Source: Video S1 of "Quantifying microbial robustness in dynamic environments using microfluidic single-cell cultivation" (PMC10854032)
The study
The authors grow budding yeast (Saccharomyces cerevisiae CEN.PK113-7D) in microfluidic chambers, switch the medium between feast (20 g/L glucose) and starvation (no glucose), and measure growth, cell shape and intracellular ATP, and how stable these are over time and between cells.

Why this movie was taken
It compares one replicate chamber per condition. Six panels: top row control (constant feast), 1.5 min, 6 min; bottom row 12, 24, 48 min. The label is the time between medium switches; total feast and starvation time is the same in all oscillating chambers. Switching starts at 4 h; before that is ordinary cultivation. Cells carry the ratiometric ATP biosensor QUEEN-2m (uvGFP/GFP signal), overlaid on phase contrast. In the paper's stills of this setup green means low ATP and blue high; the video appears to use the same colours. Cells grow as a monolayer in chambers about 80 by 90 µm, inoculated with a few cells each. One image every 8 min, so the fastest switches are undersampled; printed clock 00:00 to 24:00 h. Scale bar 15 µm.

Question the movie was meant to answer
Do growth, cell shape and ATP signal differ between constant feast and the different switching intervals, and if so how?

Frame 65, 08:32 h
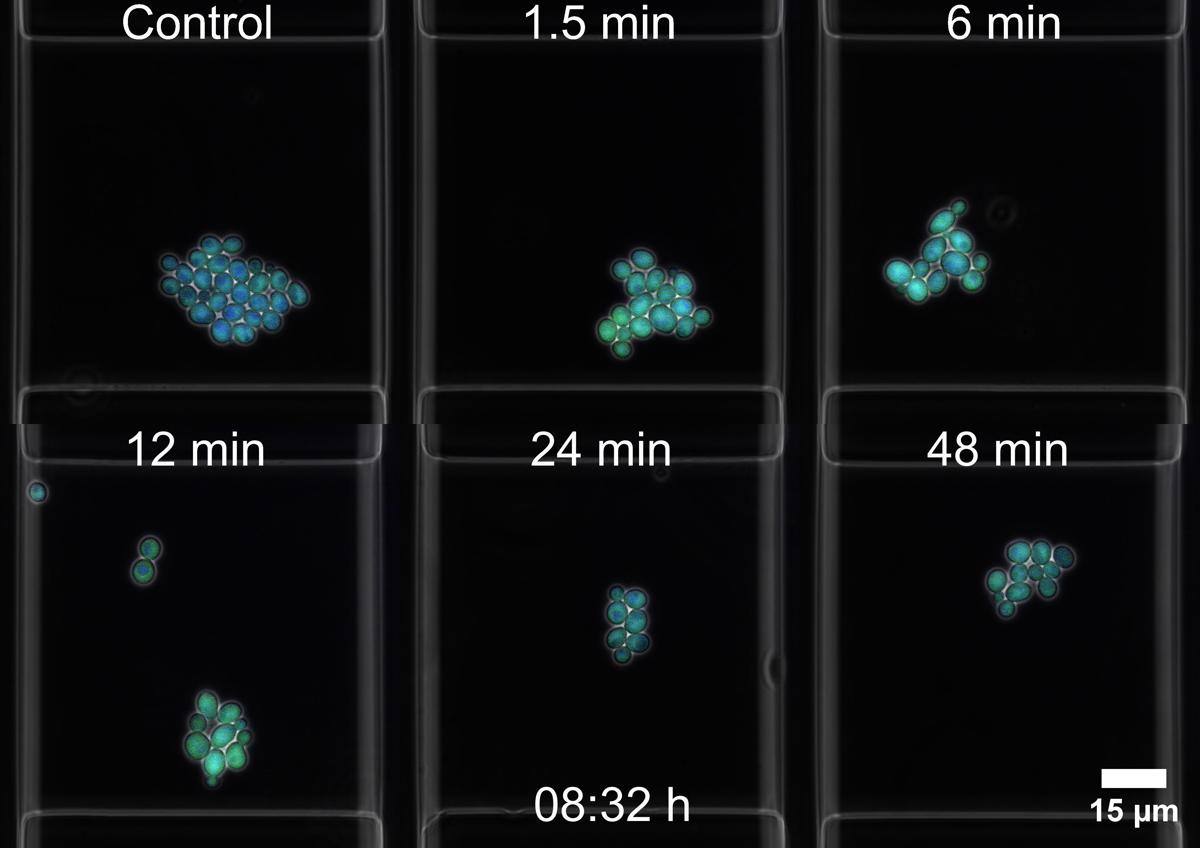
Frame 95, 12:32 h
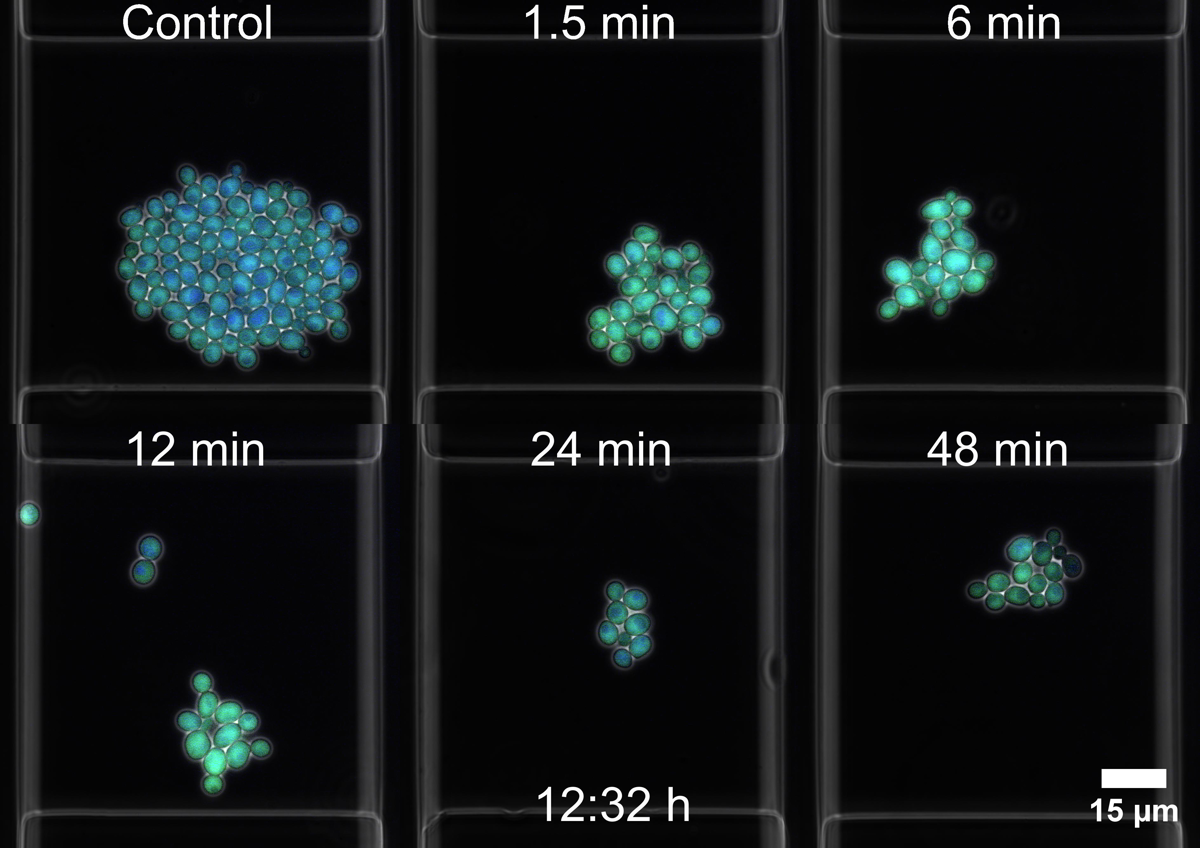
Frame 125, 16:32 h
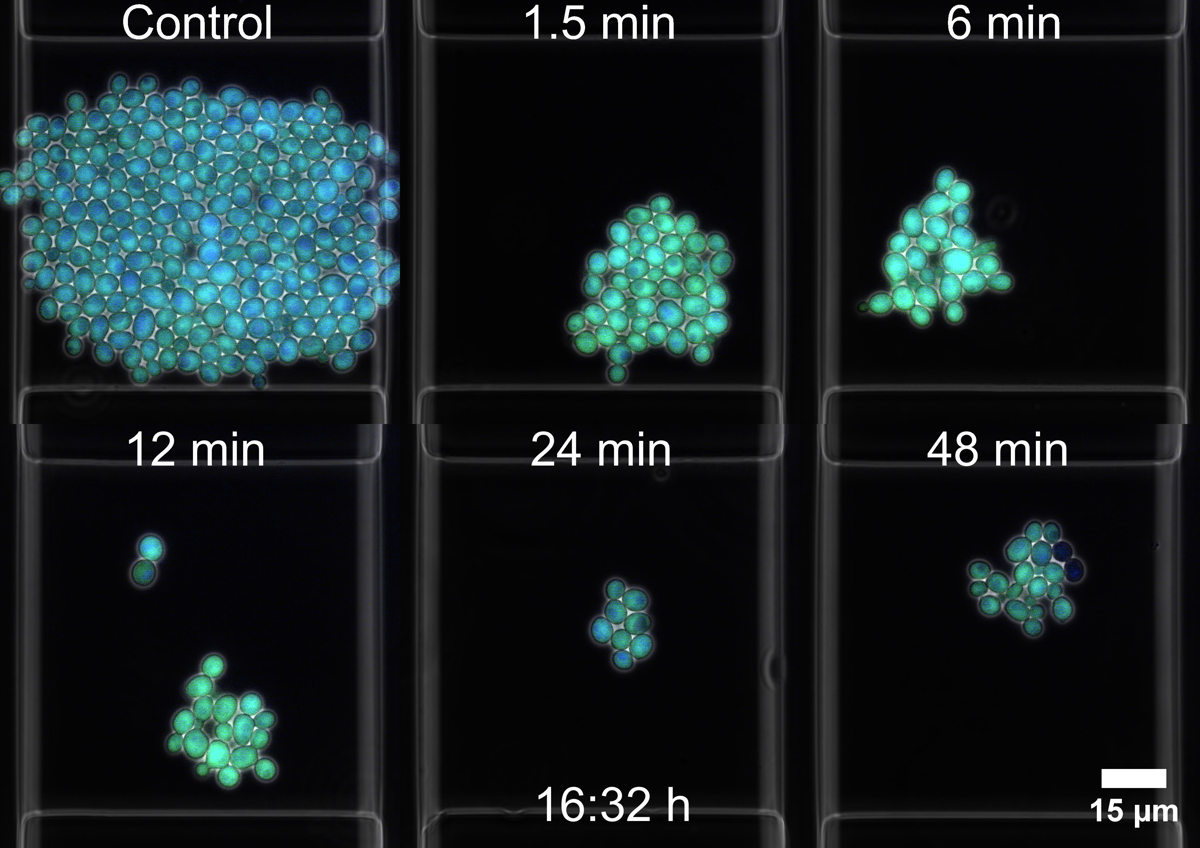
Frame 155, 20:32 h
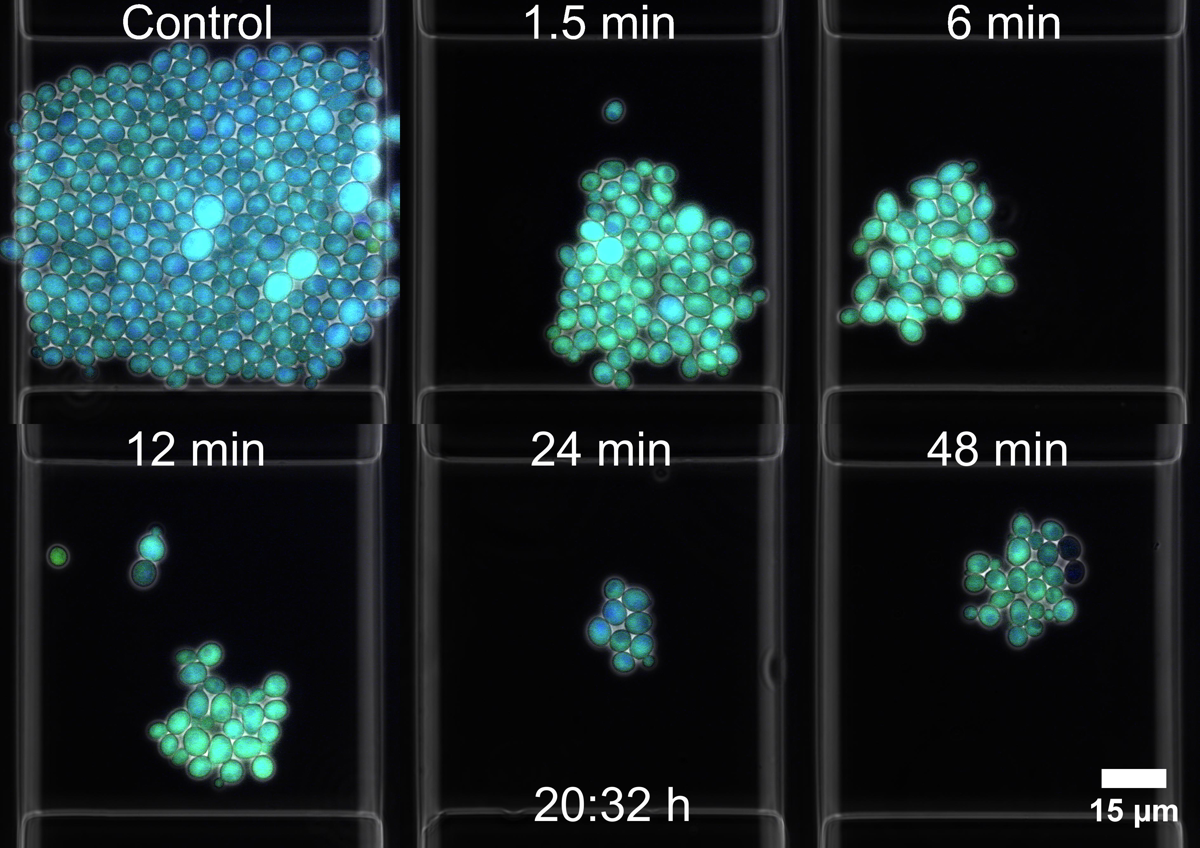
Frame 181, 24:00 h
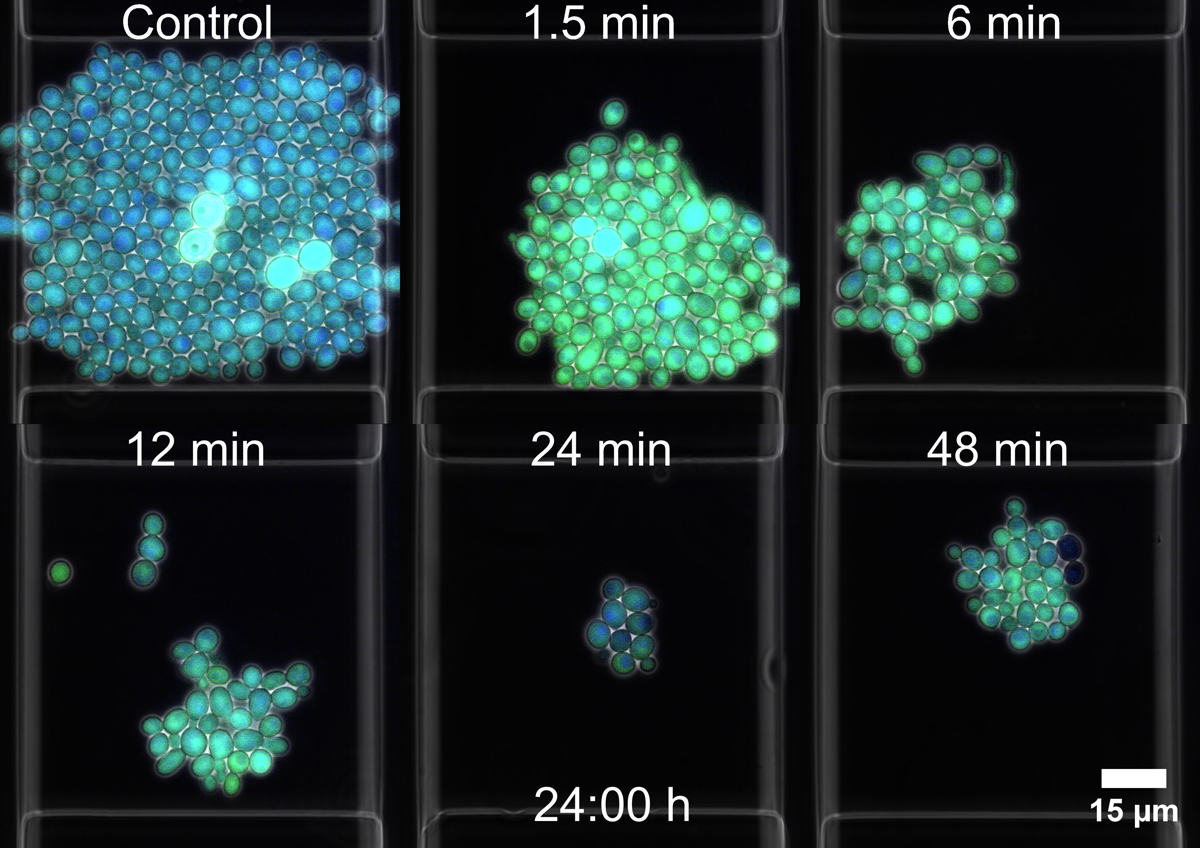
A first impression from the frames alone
A late-arriving cell swings strongly in ATP while residents in the same medium hardly dip. Seen: the newcomer reads low at 20:32, 21:12, 22:32, 23:12 and 24:00 but high at 21:52. By the nominal 12 min schedule, 21:52 is in a feast phase and the other times are in or at the start of starvation. The resident cluster, which fell deeply at 04:00, stays intermediate to high in the same frames. Earlier notes called the newcomer simply low-ATP and did not use this contrast. Inference: it may be an accidental internal control showing that the residents' shallow dips are a history-dependent state and not a weaker medium switch or sensor drift. Alternatively, cells inside a cluster could be buffered by their neighbours, or the newcomer could be damaged.

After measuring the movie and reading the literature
Late-arriving yeast cell loses ATP when glucose stops
One yeast cell that drifted into a chamber late in the experiment shows a large drop in its ATP signal at every glucose stop while the roughly 30 cells already living there react much less, but one cell of unknown origin cannot show that past exposure is the cause.

What cannot be tested comes first. The newcomer is one cell, its origin is unseen, and the movie has no readout of respiration or pH. Of four arrivals measured in this movie, only this one contrasts clearly with its residents.

Yeast cells switched between glucose and no glucose lose ATP at each stop. In the 12 min chamber the resident cluster at first drops deeply: blue/green falls to 0.46 at the 04:00 switch and recovers to about 1.04. By 20-24 h its readings at the three sampled phases are 0.86, 0.81 and 0.89. The authors' raw-ratio curves show this damping in three of three 12 min chambers; the text I read does not comment on it.

At 20:32 a small cell arrives near the left wall. In 27 of 27 frames it follows the schedule: 0.41-0.50 in starvation, 1.07-1.34 in feast. Over eight cycles its swing goes from 1.72 to 1.18 log2 units. Residents have medians of 0.16-0.19, and none of the 25-33 segmented per cycle reaches 1.0. Many residents are clipped and the newcomer is dim, which exaggerates the contrast, but unclipped residents are as flat, the gap survives offsets, and the newcomer's green changes in the opposite direction. The observation stands.

The interpretation stands in part. The medium was still switching effectively, and the isolated resident pair is by then as shallow as the cluster, so neighbours are not required. That the cause is exposure history is untested. In favour, the newcomer starts as deep as the cluster did and narrows by about 30% in 2.8 h, much like the isolated pair after its own first exposure. Against, its trough hardly rises, the cluster narrowed far faster, and a small resident at the lower edge also dips to about 0.5. The faster narrowing of the cluster also leaves open an effect of neighbours or lineage on speed. An earlier arrival in the same chamber swung no more than the isolated pair, and the 1.5 min arrival resembled its residents.

A stable metabolic difference fits nearly as well: a preprint reports that fermenting cells fall further in ATP:ADP on glucose removal than respiring ones, and resume on refeeding (PMC13622002). Bulk studies already show that repeated exposure alters the ATP response to glucose addition. The source shows the newcomer only as an unremarked green cell and leaves arriving cells out of its subpopulations.

I score this as a clear single-cell contrast of a known kind. The deciding test is to add cells of known history, with a respiration readout, beside adapted isolated cells.

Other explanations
1. Stable individual metabolic state, e.g. fermenting and poorly respiring (about 30%). For: trough stays low for all cycles seen; PMC13622002 reports fermenting "arrestor" cells fall further in ATP:ADP on glucose removal and resume on refeeding; 2 residents at the lower edge also dip. Against: swing does narrow; no respiration readout; n=1.
2. Damaged or stressed cell (about 12%). For: small, no bud in 3.4 h. Against: full recovery in each feast, slow area increase; residents bud rarely too.
3. Display effect as the whole cause (about 8%). For: dimmer residents swing more in 1 of 2 samples. Against: unclipped residents, offsets to 120 and opposite-signed green change.
4. Cytosolic pH acting on the sensor (about 5%). Untested.
5. Neighbour effects (about 5%). Against: by 20-24 h the isolated pair (2 of 2 cells, plus bud) is as shallow as the cluster. For: at equal exposure (3.6 h) the pair still swung 0.69-0.74 while the cluster was at 0.28, so company, or lineage, may speed the damping. My earlier outright rejection was too strong: neighbours are not needed for a shallow swing, but an effect on its speed is not excluded.
6. Weaker medium switch at the residents (under 2%). Against: newcomer in the same chamber, near the isolated pair, swings fully.

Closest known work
Nearest, opened: PMC13622002 (preprint). Yeast cells in the same medium differ in ATP:ADP fall on glucose removal because of prior fermentative or respiratory state; arrestors resume on refeeding. Same: cell-to-cell contrast in the same medium. Differs: single shift to galactose, another sensor, no repeated cycles. Left as new: one arriving cell beside residents exposed for 16 h to repeated cycles.
- PMC10854032 (source, opened): plots population ATP damping at 6 and 12 min; no arriving cell, no history test.
- PMC4101510 (passages opened): 400 s feast/famine gives reproducible cycles after 3-4 h and no ATP paradox. Bulk culture, response to glucose addition.
- PMC5613340 (passages opened): cells under cyclic perturbation show no ATP drop on glucose addition. Bulk culture.
- PMC13179603 (passages opened): same group, QUEEN-2m; adaptation phase in growth rate and size, stable ATP subpopulations in Ethanol Red but not CEN.PK113-7D. No arriving cells in the passages read.
- PMC8776715 (passages opened): toolbox containing QUEEN-2m.
- PMC10793178 (abstract only): ATP sensor plus antimycin A separates fermentative from respiratory cells.

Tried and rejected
- Clipping or a hidden offset as the whole cause: did not remove the gap.
- Rule that arrivals swing more than residents: rejected. Earlier 12 min arrival: swing 0.45-0.62 at frames 58-61, not above the isolated pair (0.62-0.74 at frames 55-58), narrowing to 0.14-0.22 by frames 79-82. 1.5 min arrival: 0.71-0.82 low, 1.04-1.16 high after the first frames; residents 0.62-0.69 and 0.86-0.91. 48 min arrival: 0.65-0.77 against 0.86-0.97, followed in 7 frames.
- My first argument that the newcomer fails to adapt like residents: weakened. It holds against the cluster, not against the isolated pair.
- Neighbour buffering as a requirement: rejected for 20-24 h only; effect on speed open.
- First measurement script ran out of memory, redone.

